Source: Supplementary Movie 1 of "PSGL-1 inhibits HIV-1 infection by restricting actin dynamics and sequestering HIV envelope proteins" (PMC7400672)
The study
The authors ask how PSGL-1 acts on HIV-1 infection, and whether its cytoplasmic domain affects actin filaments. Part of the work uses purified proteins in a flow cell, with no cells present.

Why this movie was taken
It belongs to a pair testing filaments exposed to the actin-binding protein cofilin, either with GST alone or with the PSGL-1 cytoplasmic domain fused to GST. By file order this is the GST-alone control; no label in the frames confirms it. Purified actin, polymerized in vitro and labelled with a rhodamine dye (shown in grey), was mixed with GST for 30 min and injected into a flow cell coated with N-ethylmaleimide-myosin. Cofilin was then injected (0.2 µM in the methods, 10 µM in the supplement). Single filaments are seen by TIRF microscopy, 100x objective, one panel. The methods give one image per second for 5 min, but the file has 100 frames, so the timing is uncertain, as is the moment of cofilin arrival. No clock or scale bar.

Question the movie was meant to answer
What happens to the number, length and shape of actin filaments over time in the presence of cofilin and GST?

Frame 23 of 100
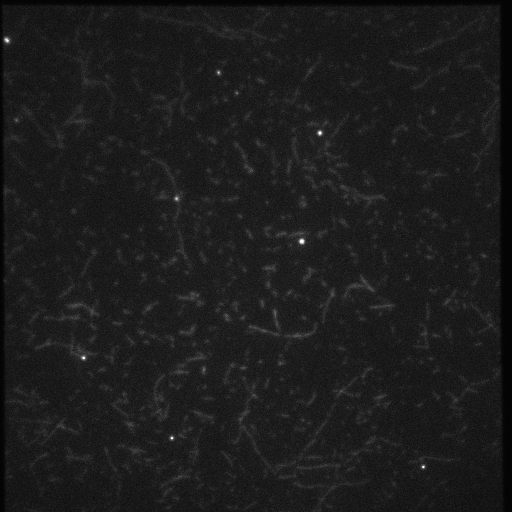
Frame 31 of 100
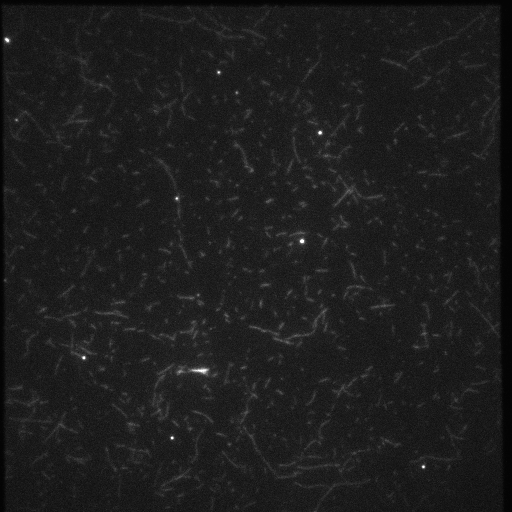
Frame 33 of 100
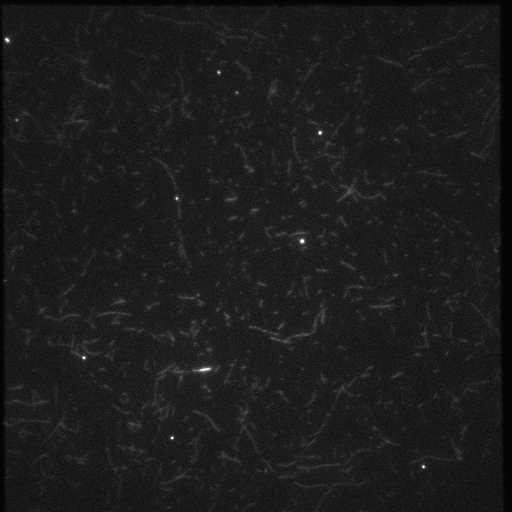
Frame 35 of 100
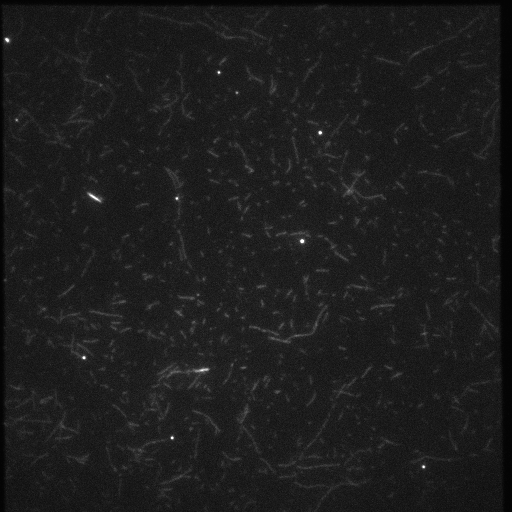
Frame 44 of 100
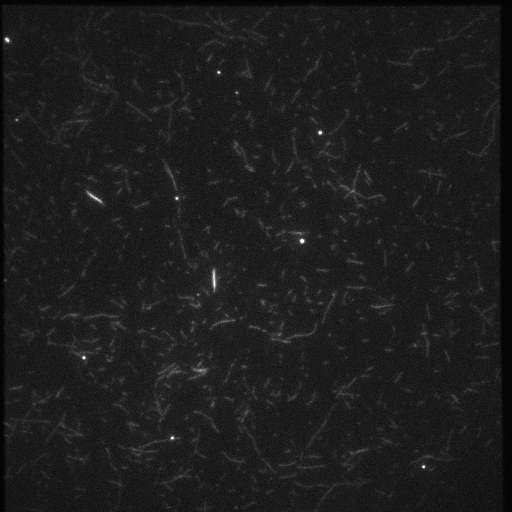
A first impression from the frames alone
Four very bright actin bodies arrive ready-made in one short window, with no comparable arrivals in the other sampled frames. The sampled frames show no such bodies before about frame 28. Four then appear in fewer than 20 frames, and no further one is evident in the sampled frames to frame 100. Each appears abruptly, much brighter than single filaments, so each was probably assembled in solution before landing. The clustering suggests a pulse of bundled actin rather than steady background landing. Known from other work: cofilin-saturated actin can associate into rods, and double-headed NEM-myosin can crosslink actin. My inference is that the pulse could be cofilin-induced bundles, actin crosslinked by shed NEM-myosin, or clumps swept in by flow. If cofilin-dependent, they would be a bundling product in an assay read only for severing.

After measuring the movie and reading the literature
Bright actin bundles land in both assay movies
Seven short, thick bundles of actin settled on the glass across two movies, four of them within about a minute in one movie; one fell apart into thin filaments, and nothing filmed tells us whether cofilin, a crowding agent or old clumps made them.

What cannot be tested comes first: no movie without cofilin, no mark of when cofilin enters, and no replicate. The cause of the rods is therefore open.

The rods themselves are real. Four land in this movie, at frames 28, 34, 38-39 and 46, and three in the companion movie, at 31-32, 86 and about 87-89. The detector finds no fifth here, and recovered a pasted rod in 50 of 50 frames. The four are straight, tapered, about 20-25 px long and carry about seven or more times the fluorescence per length of a typical single filament; the first two are partly saturated, so underestimated. Focus, drift and duplicate frames do not explain them.

Six of seven become whole within about two frames, and three of seven are preceded by a bright spot or partial rod. Assembly before landing is the natural inference. One companion rod builds over two or three frames and could have formed on the surface. One of seven splays into thin filaments. The other six stay as rods while filmed.

The 'pulse' is weak: about 2% by chance in this movie, judged after the fact, but about 34% when any four of seven pooled arrivals count. No surge of thin-filament landing accompanies it. Against a purely random rain, neither movie shows a rod before frame 28 (p about 0.11, after the fact).

My best guess, at 45%, is weak non-specific bundling, probably by methylcellulose. That polymer bundles actin, is in this paper's other imaging buffer and in a similar published TIRF assay, and the splaying rod fits weak cohesion. Several results count against it: six rods hold together, the published bundling used denser actin, Fig. 2f shows no comparable rod in methylcellulose although at 10 nM actin, and two rods fade faster than single filaments. Stock clumps, cofilin bundling and shed myosin all remain possible.

The passages and Fig. 2 of the source paper do not report the rods. The nearest known result is methylcellulose bundling, PMC2443286. What is left as new is small: rods landing, and one coming apart, in a severing assay. Anyone scoring such movies should exclude them.

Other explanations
1. Clumps from the actin stock or loosened by injection flow, about 20%. For: arrival from solution, cluster in movie 1. Against: newly landed thin-filament area shows no surge in frames 28-46 (563 px per frame, against 546, 565 and 600 in later blocks); rods are straight and alike in length.
2. Cofilin-dependent bundles, about 15%. For: no rod before frame 28 in 2 of 2 movies; cofilin may be 10 uM (legend) or 0.2 uM (Methods); PMC9068697 cites that cofilin oligomers bundle actin. Against: 3 rods land with CD-GST, which the paper says blocks cofilin binding; no rods in the Fig. 2f GST/cofilin panel (1 min, 10 uM, small field). Neither excludes it.
3. Crosslinking by shed NEM-myosin, about 10%. For: it can crosslink. Against: b1 splays on the NEM-myosin surface (1 of 7). Untested.
4. GST or GST-fusion dimers crosslinking actin, about 5%. GST does not co-sediment with F-actin, but CD-GST does bind, so this is weaker for movie 1 than movie 2.
5. Imaging artefact, about 1%. Against: no duplicate frames or focus jump, neighbours continuous, rods persist and shift.
About 4% is left for causes not listed.

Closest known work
Nearest: PMC2443286 (opened): methylcellulose from 0.2% bundles F-actin with no bundling protein. Same: bundles of plain actin. Differs: 9.5 uM bulk actin, no cofilin. Left as new: only that small rods are seen landing, and one splaying, in a cofilin severing assay; whether methylcellulose was present is unconfirmed.
PMC10101649 (opened): ADF7 severing on NEM-myosin, TIRF, 0.5% methylcellulose, 3 s. Same assay type; passages read do not mention bundles; movies not opened.
PMC3924271 (opened): malaria ADF1 and human cofilin severing with 0.5% methylcellulose; no passage returned for 'bundl'.
PMC10949937 (opened): fascin bundles of about 10 filaments resist cofilin in 0.2% methylcellulose. Similar size, but a crosslinker made them.
PMC9068697 (opened): cofilin-decorated bundles in neurons; cites cofilin oligomers bundling actin in vitro.
PMC11322001 (search abstract only): tactoid-shaped peptide-DNA bundles; shape resemblance only.

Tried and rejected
- First single-filament profiles used montage coordinates and failed; replaced by segmentation.
- Frame 86 flash as a fifth rod: overlapping filaments. Frame 97 points: small spots in one frame.
- Census of objects at 3.5 times a single filament: missed b1 at frame 30 and b4 throughout (edge rule), so its empty early frames are not used as a negative; the a check detector and paste control are.
- Paste control does not model defocus in movie 2.
- Mass balance of b1 against surrounding signal: too noisy to show all released filaments stayed.
- Bright spots as bleaching reference: most saturate.
- Flow pulse at frames 28-46: no surge in newly landed thin filaments; this test is blind to a pulse of bundles only.
- Pulse tied to cofilin arrival: no marker in either movie.

